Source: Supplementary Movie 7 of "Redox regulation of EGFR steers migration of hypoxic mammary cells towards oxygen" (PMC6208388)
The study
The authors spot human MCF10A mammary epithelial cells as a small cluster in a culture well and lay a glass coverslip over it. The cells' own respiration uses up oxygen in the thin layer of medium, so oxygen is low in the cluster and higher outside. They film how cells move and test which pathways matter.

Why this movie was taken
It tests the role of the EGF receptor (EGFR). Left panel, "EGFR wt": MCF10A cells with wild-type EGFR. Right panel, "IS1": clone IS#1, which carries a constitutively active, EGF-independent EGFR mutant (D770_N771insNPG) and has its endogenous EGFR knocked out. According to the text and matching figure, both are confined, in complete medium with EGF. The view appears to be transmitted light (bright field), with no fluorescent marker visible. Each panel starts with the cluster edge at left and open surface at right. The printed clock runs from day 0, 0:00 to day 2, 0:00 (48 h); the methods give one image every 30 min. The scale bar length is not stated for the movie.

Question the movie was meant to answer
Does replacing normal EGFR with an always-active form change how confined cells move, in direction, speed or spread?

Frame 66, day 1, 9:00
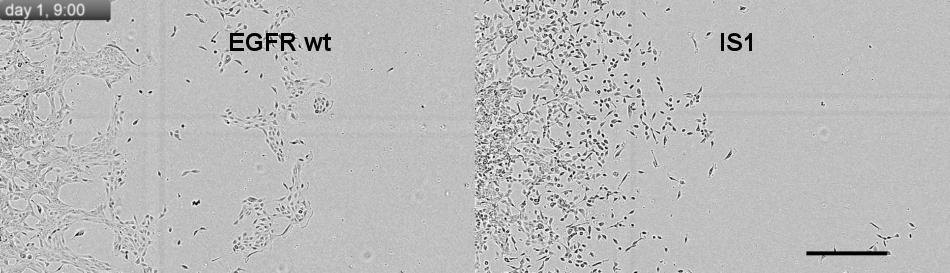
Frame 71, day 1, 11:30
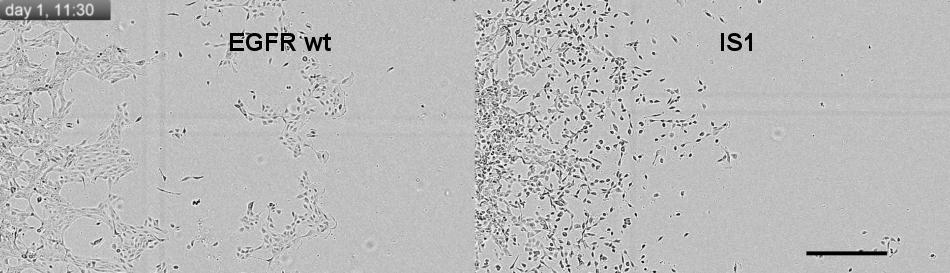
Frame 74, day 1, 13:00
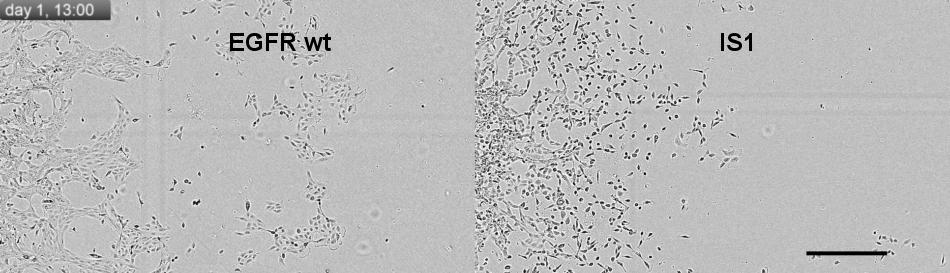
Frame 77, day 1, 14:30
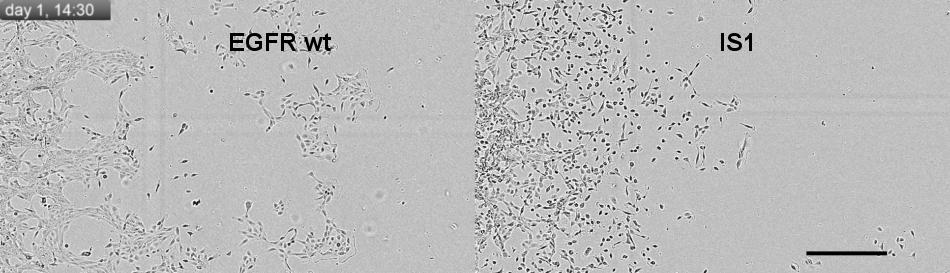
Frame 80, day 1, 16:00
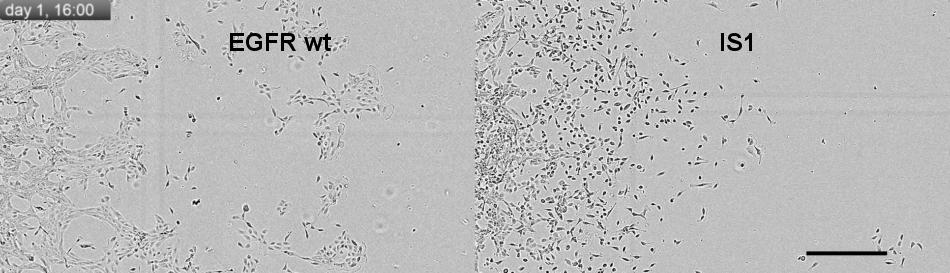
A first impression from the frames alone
Fragments of the wild-type band keep nearly the same pace despite different sizes and broken links, whereas similar clusters behind it stall. Seen in frames: after the band breaks up, large leading groups and a small intermediate cluster advance at similar rates, while clusters of comparable size behind them creep or stop. The front's pace is close to constant for over a day. Inference: position within a travelling cue, rather than group size or mechanical connection, may set the speed. This is the behaviour expected of a self-renewed gradient. The fragments sit side by side, so each may depend on its neighbours' oxygen consumption even without touching.

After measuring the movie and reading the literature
Broken band advances; stragglers slower on average
In one film of breast cells escaping low oxygen, the pieces of a broken migrating band keep advancing while groups left behind it go about half as fast on average, but with exceptions, and a sister film repeats only part of this.

Two results go against the finding. In the sister wild-type film, Movie 3, detached groups 800-1100 µm behind the front still advance at 21.8 µm/h (65 cells), close to front velocity. In the film itself, 2 of 11 tracked group segments far behind the front moved as fast as leaders. The claim that groups behind stall is therefore too strong. The decisive experiments, imaging oxygen around fragments or removing one, cannot be done from these films.

Confined breast epithelial cells shed a band that travels outward and breaks up. Its three main pieces advance steadily, their edges at 54, 42 and 50 µm/h over frames 31-96, with a temporary slowing of the middle one. Cells inside them move outward at 34, 29 and 24 µm/h, a modest difference whose order follows the size of the linked groups. The paces are broadly similar but not equal.

Behind the front, cells lose direction more than speed. Outward velocity falls from 33 µm/h to 11.5 at 700-1000 µm, while path speed falls from 48 to 34. Groups of 5-30 cells show the same halving, and doubling group size adds about 2 µm/h. As whole groups, rear segments average 18.5 and leading ones 34.1 µm/h, with wide overlap.

Slower cells naturally end up behind, and the 21 that fell back were already slower than the 74 that stayed. Even so, distance predicts the next two hours' velocity at equal current velocity. Both sorting and position seem to act.

Physical links give mixed results. Linked tails outran detached groups in this film (25 against 14 µm/h). In Movie 3 detached groups did as well or better, and velocity was flat above ten cells. Three satellite clusters ahead of that band hardly advanced, but they also moved less overall and did not clearly restart when the band came, which a simple gradient account leaves unexplained.

The best reading is that position in a travelling self-made gradient helps to set direction, with sorting, size and linkage as possible contributors. That oxygen is the cue comes from the paper, not from these pixels.

Most of this is in print. The Movie 3 legend says that only front cells are directed, the discussion proposes self-perpetuating gradients, and Fig. 5e plots the detached peak. Tweedy 2016 is the nearest known result: directed leaders and undirected followers of identical type. What remains is a fragment-level description from two wells, of modest interest.

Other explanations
(a) Sorting by intrinsic motility. Near-front cells that later fell >500 µm behind (n=21) were already slower than those that stayed (n=74): outward 25.6 vs 36.7 (p=0.04), path speed 40.5 vs 48.7 µm/h (p=0.01); they also started farther back, 323 vs 165 µm. Probably contributes; main cause about 0.15. Against it as sole cause: the lagged regression.

(b) Mechanical coupling to leaders: linked tails beat detached groups in Movie 7 at 600-800 µm, not in Movie 3. Main cause about 0.1.

(c) Group size: supported by the leader order and the weak slope in Movie 7; flat above 10 cells in Movie 3, where singles to triples were slower, 17.5. Main cause about 0.1.

(d) Crowding or free-edge expansion: unconfined Movie 3 cells advance 3-9 µm/h at every depth; satellites with free space hardly advance. About 0.05.

(e) Drift, label or segmentation artefact: static marks do not move and label text was masked, so unlikely for the trend. Merging and splitting do affect single group speeds.

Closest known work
Nearest: PMC4794234 (Tweedy 2016; passages opened). Same: leading cells directed, identical cells behind undirected, surplus cells left behind, wave unaffected by starting population. Differs: self-generated folate gradient, not oxygen, not epithelial groups.

PMC8378850 (Cochet-Escartin 2021; passages opened). Same: confined cells, constant-speed ring, trail with normal speed and low bias, bias only in and a few tens of µm around the ring. Differs: Dictyostelium; no fragment test in the passages read.

PMC9667613 (2022; passages opened). Same cells among others; gradient said to be translated outward with the migrating front. No fragment analysis in the passages read.

PMC7066204, PMC4196730 and PMC4930173 seen only as search openings.

Left as new: only the fragment-level description (pace against size and linkage in two movies) and three slow satellite clusters ahead of the band in one movie.

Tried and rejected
Whole-segment overlap tracking: groups merge and split and centroids jump, and the middle cluster was lost in most frames; used only for group counts. First Movie 3 front definition took satellites as the front; replaced by a hand-limited band front. A Movie 7-only coupling effect was not repeated in Movie 3. A possible restart of stragglers at lower left: large groups there moved only -0.3 to 10 µm/h. Early-frame front speeds of a check counted debris and were discarded. My first draft took the fall in Movie 3 at 800-1500 µm (8.6, 2.7 µm/h) as straggler slowing; withdrawn, because that zone includes the parent sheet and the detached groups there still move 21.8 µm/h (65 cells).

